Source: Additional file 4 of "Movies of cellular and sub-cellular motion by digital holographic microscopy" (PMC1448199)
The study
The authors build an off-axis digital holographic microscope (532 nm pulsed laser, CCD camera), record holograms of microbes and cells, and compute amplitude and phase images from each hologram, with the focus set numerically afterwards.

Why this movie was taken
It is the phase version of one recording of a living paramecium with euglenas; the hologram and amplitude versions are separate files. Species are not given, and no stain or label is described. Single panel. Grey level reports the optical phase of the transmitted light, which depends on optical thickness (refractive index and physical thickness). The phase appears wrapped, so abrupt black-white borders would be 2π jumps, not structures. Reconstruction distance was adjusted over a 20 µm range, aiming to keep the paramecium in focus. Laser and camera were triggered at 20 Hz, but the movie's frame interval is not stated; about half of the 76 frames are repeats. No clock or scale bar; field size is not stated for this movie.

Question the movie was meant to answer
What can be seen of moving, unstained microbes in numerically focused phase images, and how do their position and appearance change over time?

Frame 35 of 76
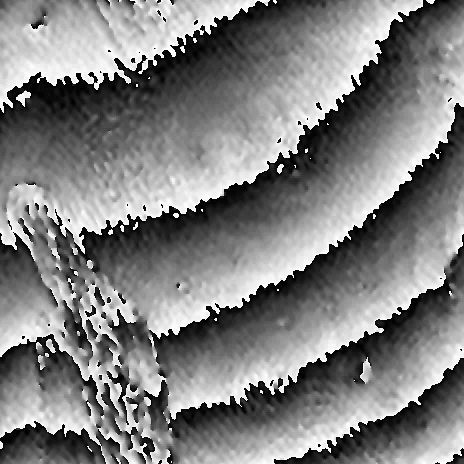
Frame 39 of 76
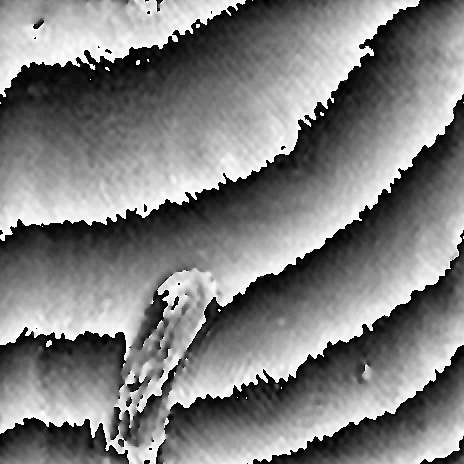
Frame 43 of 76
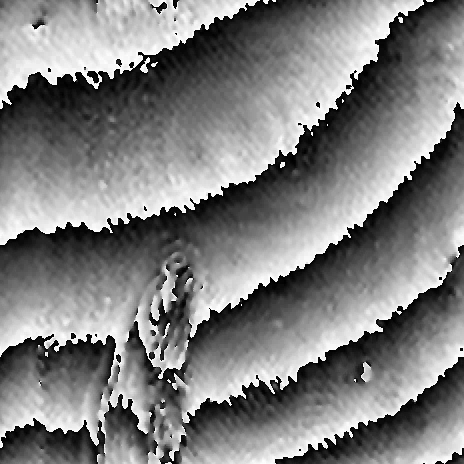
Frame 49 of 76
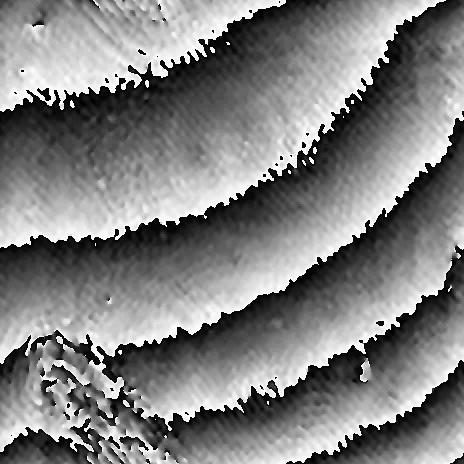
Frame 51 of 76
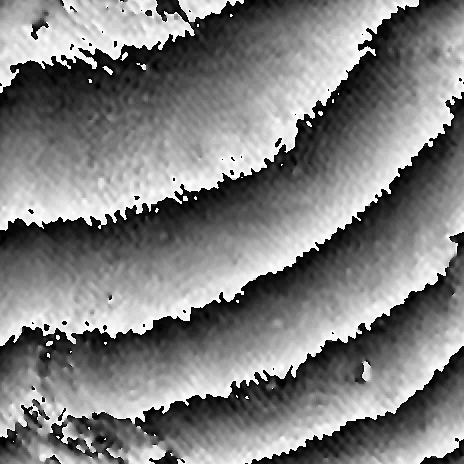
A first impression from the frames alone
The front tip is sharp on sweeps one way and blurred on the sweep back, as expected for a conical gyration that passes through two depths. Seen: the front is cleanly outlined while it moves across in frames 35-41 and again in 53-55. On the intervening return sweep (43-51) it develops rings, loses its outline and looks narrow or ragged. The two half-sweeps also differ in apparent speed. Known: in avoiding reactions the anterior end can swing around a cone while the rear stays nearly still. Inference: one flat movie may have captured slightly more than one turn of a three-dimensional gyration, with the far and near halves separated by focus. The raw holograms should then contain the handedness of the turn, which the phase movie alone cannot give.

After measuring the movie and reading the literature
Paramecium tip swing: focus fixed, cone untested
In one recording a Paramecium backs up and swings its front end right, left and right again; re-focusing the holograms shows the movie keeps one fixed focus, but the depth of the front cannot be followed through the leftward swing, so neither a cone nor its direction is shown.

The test this finding needs is a track of tip depth against sideways position. I ran it, and it failed where it mattered: none of the five return-sweep exposures (43-51) gave a usable depth. The cone and its handedness are therefore untested, not refuted.

What is seen is one event. A Paramecium backs down the field, then swings its front right, left and right again. The swing is in the phase and amplitude movies and rests on 12 exposures, since every frame is doubled. Sideways steps are smaller on the return, but the time between exposures is unknown and the body also moved.

The split into sharp and blurred sweeps is visible by eye, but only partly: frame 41 is already fringed and 43-45 still have an amplitude outline. A measured edge gradient does not separate the two sweeps. I count this against the observation.

One rival is settled. In 38 of 38 unique exposures, the same reconstruction distance, 404.0-404.3 units, reproduces the published amplitude picture; the phase movie agrees in 11 of 11 exposures tested. Static debris is sharpest near there. A changed focus setting cannot explain the blur, and the 20 um adjustment stated in the text is not present in these files. Ten-nanosecond pulses make motion blur negligible.

Depth evidence is modest. Against frame 39, four of nine matched frames (35, 41, 53, 55) come out 20-60 units lower in all four overlapping sectors. Controls set the error: steady-swimming pairs differ by 0-25 units, simulated flattening of the cell gives a false 20, and a true 50-unit step is recovered. Some depth change is thus suggested. But its clearest step, 39 to 41, lies inside a sweep called sharp. Frames 37 and 57 give contradictory values depending on the reference, and 43-47 scatter from -135 to +140. That is not the two-level pattern proposed.

I favour a turn seen through a fixed plane with depth, tilt and roll mixed (60%), over a cone separated by focus (25%). Roll and tilt are inferences from the look of refocused stacks. Against them, the edge search found maxima in 47 and 49 as strong as in 39, and simulated tilt did not disturb the matching.

The source text and all four figures do not describe the turn. The behaviour is known: an avoiding Paramecium backs and reorients while its rotation axis tilts (PMC9946239). Nothing behavioural is new. What remains is a note on this file: its numerical focus never changes.

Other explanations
1. Conical gyration with far and near halves separated by focus: about 25%. For: right-left-right swing, unequal lateral steps, some depth change, known behaviour. Against: the clearest depth difference (39 to 41) is inside the supposedly sharp sweep; sharp frames 41, 53, 55 are not at f39's depth; return depth not measured; f57 and f37 do not close. No loop, no handedness.
2. Changed reconstruction distance: about 1%; refuted for this file.
3. Motion blur: about 1%; 10 ns pulse.
4. Speckle, wrapping or overlap with other out-of-focus objects producing the apparent split: about 8%. For: edge gradient does not separate sweeps. Against: amplitude also changes; mean hologram brightness in 43-51 (53-76) overlaps that in 37-41 (51-85).
5. f53-57 is another cell: about 5%; other paramecia are in view and identity after f51 was not tested.

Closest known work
PMC9946239, opened by passages, is the nearest: in an avoiding reaction the cell backs, turns and swims on while spinning, and the rotation axis tilts further from the body axis (citing Jennings). Same class of behaviour; it gives kinematics and a model, not hologram-derived depth. Left as new here: nothing behavioural; only the finding that this movie file uses one reconstruction distance.
PMC1448199, opened: source, does not describe the turn.
Seen as abstracts only: PMC8531007 (3D helix of Tetrahymena), PMC6023239 (holographic depth and roll chirality in sperm), PMC4541324 (Paramecium turning and bending in confinement). Different cells, methods or contexts.

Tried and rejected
Too narrow a distance search (r no more than 0.07), fixed; checks gave no usable match. Three focus metrics recovered simulated depth in most cases but with edge outliers up to 90 units, and disagreed by up to 200 on real tips. Pairwise depth solution: residual 50 units, as large as the signal. First sector matching hit its radius limit in several frames; repeated with a wider limit and controls, after which f57 no longer counts as agreeing with 41, 53 and 55. Edge-based best focus was dominated by speckle. Body-edge depth not firm; steady pairs 9/11 and 19/21 looked alike. Not tested: roll, cell identity after f51, handedness.

